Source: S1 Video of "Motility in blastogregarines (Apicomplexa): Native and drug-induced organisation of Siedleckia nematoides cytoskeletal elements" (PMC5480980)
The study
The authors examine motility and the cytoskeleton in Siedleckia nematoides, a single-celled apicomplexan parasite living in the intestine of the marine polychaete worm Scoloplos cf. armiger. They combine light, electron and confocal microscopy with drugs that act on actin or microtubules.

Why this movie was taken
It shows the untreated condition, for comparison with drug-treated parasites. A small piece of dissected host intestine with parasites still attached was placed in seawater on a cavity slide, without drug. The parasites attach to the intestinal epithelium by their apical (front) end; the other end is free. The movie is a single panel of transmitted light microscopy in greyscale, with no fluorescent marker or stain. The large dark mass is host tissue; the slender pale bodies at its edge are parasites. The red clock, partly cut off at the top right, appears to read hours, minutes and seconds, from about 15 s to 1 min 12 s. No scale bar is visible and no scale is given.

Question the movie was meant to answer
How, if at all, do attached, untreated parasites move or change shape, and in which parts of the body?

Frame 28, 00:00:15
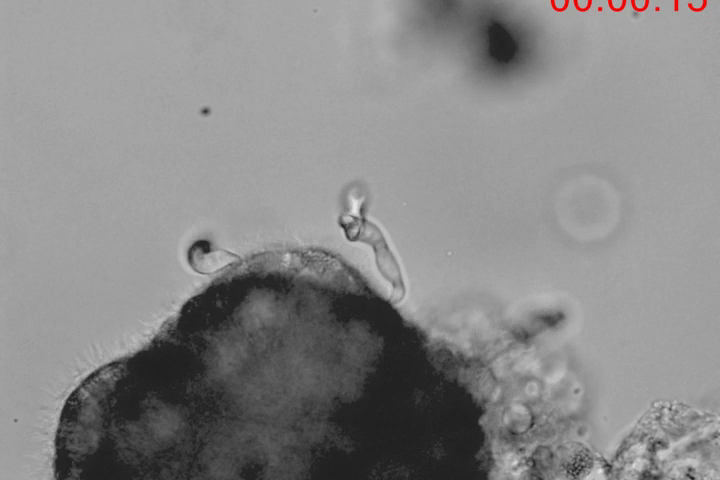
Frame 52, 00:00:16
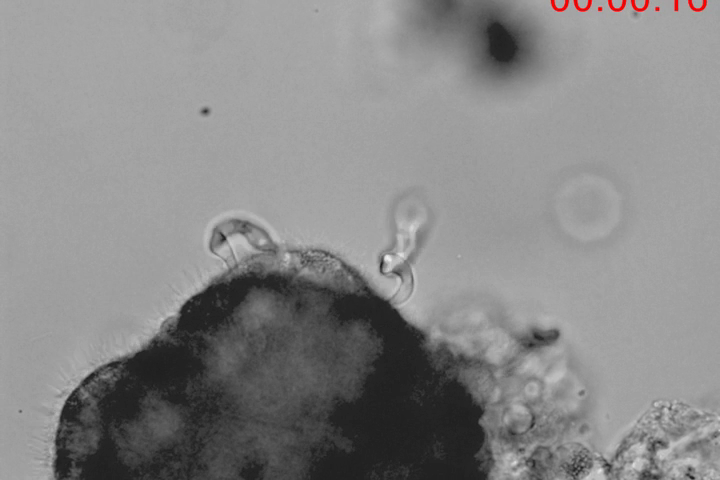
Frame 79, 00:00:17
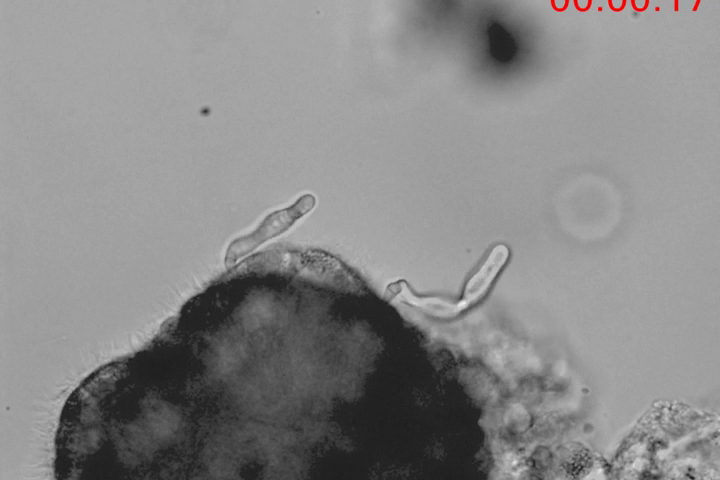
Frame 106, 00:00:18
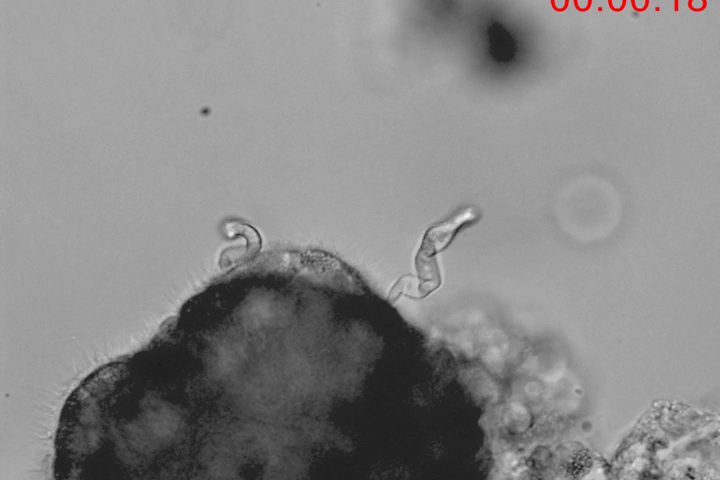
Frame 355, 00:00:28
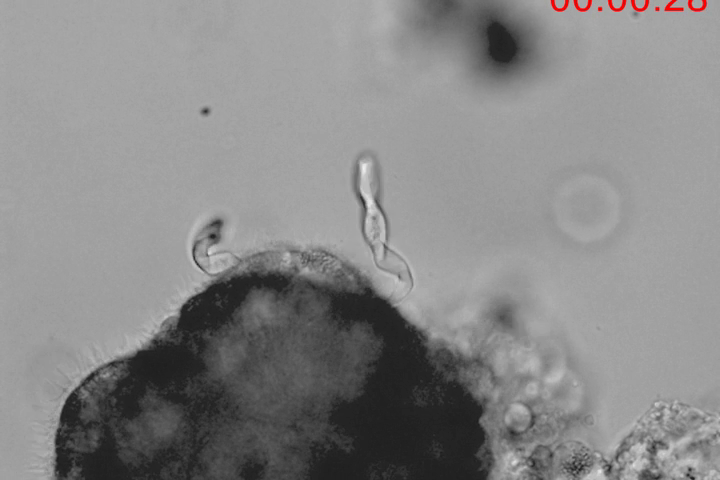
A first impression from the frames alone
Hooks made from the two upright postures have opposite tip contrast, suggesting an orbiting bend rather than a flat back-and-forth stroke. Seen: when the cell hooks from pointing away, its tip is dark (28, 355, 712, 1099). When it hooks from leaning toward the crest, the tip is bright (84, 419, 1172, 1339). Established: transmitted-light contrast can invert on opposite sides of focus. Inference: the two hooks may leave the focal plane in opposite directions, so the free end could trace a loop around the attachment in one rotational sense. One bend direction rotating around the cortex would then explain what my notes read as alternate activation of opposite faces. Overlapping edges or seeing the flattened body edge-on could also darken the tip.

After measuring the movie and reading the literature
Anchored gut parasite sweeps a loop in depth
In one of two measured worm-like parasites fixed by the front end, the free tip hooks out of focus in opposite ways after its two sweeps (8 of 8 against 8 of 8 hooks), so it probably loops through depth instead of wagging flat, but depth itself was not measured.

Siedleckia holds the gut lining by its front end and beats its free body. Is that beat a flat wag or a path through depth? No depth was measured, so the answer stays an inference, and it rests on one cell of two.

The contrast difference itself is real. In the left cell, the tip hooking from the left-pointing posture is dark with a white halo; hooking from the right-leaning posture it is bright with a dark halo. Across eight hooks of each kind, the darkest value, brightest value and their sum do not overlap. The measure uses the whole silhouette, because tip tracking failed.

Does contrast report side of focus? The operator refocused around frames 700-850. Similar postures then changed: the lower body was far darker at 787-790 and brighter at 808-820. These frames were few and chosen by eye, and a block-wise average did not show the inversion. Overlap of turns may add darkness.

A flat but tilted stroke would look the same at the same place on both sweeps. Instead contrast follows direction of motion: r=-0.46, beyond every circular shift, negative in seven of seven cycles. Before refocusing the test is only marginal (p=0.048). Between hooks the sweeps overlap slightly, and late in the leftward sweep the tip is near focus or darkish. A closed loop is therefore likely, about 70%, but a figure-eight remains possible.

The neighbour beats faster (4.1 s against 6.9 s) and is visibly helical. Its far end is bright and blurred in eight of eight rightward frames, but also bright in three of eight leftward ones, and its loop test is negative (p=0.51). An opposite sense is only a hint. None of five other movies can test it.

The mechanism is untested: one bend rotating round the cortex and opposite faces acting in turn both remain open.

The paper already calls the movement pendular, twisting and wavy, compares it to sporozoites that swivel or rotate, and shows twisted cells in Fig 1F and 1I. Table 3 gives beat rates only. The passages read give no depth path or sense. What is left as new is the phase relation between stroke and focus, a refinement of a known twisting movement. The next test is fast through-focus or two-plane imaging of several attached cells, scoring whether each tip path closes, keeps one sense, and shares it with its neighbours.

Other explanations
1. Tip contrast from overlap or the flat body seen edge-on. For: the body is flattened, overlapping elbows are dark in the right cell, block-wise focus test negative. Against: tips are blurred with inverted halos; refocusing alters similar postures. About 12% as main cause; probably adds darkness in tight hooks.
2. Figure-eight, or depth excursions only near the hooks. For: the tip is near focus or darkish late in the leftward sweep (139-157), and windows between hooks overlap slightly. Against: most cycles still differ between sweeps in those windows. About 14%; needs depth data.
3. Flat stroke in a tilted plane: contrast would follow position, equal on both sweeps. Against: it follows velocity, 7/7 cycles. About 3%.
4. Focus drift or operator refocusing. The pattern is present before and after (p=0.048 before). About 1%.
5. Flow or ciliary current moving the cells: against, the two cells have different periods in one field. Under 3% as cause of the motion; not directly tested.

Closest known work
PMC5480980 (source; the only paper opened, in passages): same cells, twisting and travelling waves reported, rotation by analogy. What is left as new is the phase relation: opposite focus contrast on the two strokes, suggesting a loop of constant sense. Not opened, search results only: PMC5669490 and PMC11500723 (archigregarines), PMC3849649 (eugregarine gliding), sporozoite papers from a check. The source cites older Selenidium studies of bending, coiling, rolling and pendular movement that I could not find in the searchable set, so an earlier account of three-dimensional beating cannot be ruled out.

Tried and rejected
Geodesic tip tracker captured tissue instead of the tip. Out-of-focus ring as a focus gauge: four fits failed to follow it. Block-wise basal-body contrast did not show inversion, a result against the reading; the matched-posture frames used instead were few and chosen by eye. Silhouette-core contrast was negative on both sweeps. Right-cell loop correlation not significant. Drug movies unsuitable for rotation sense.

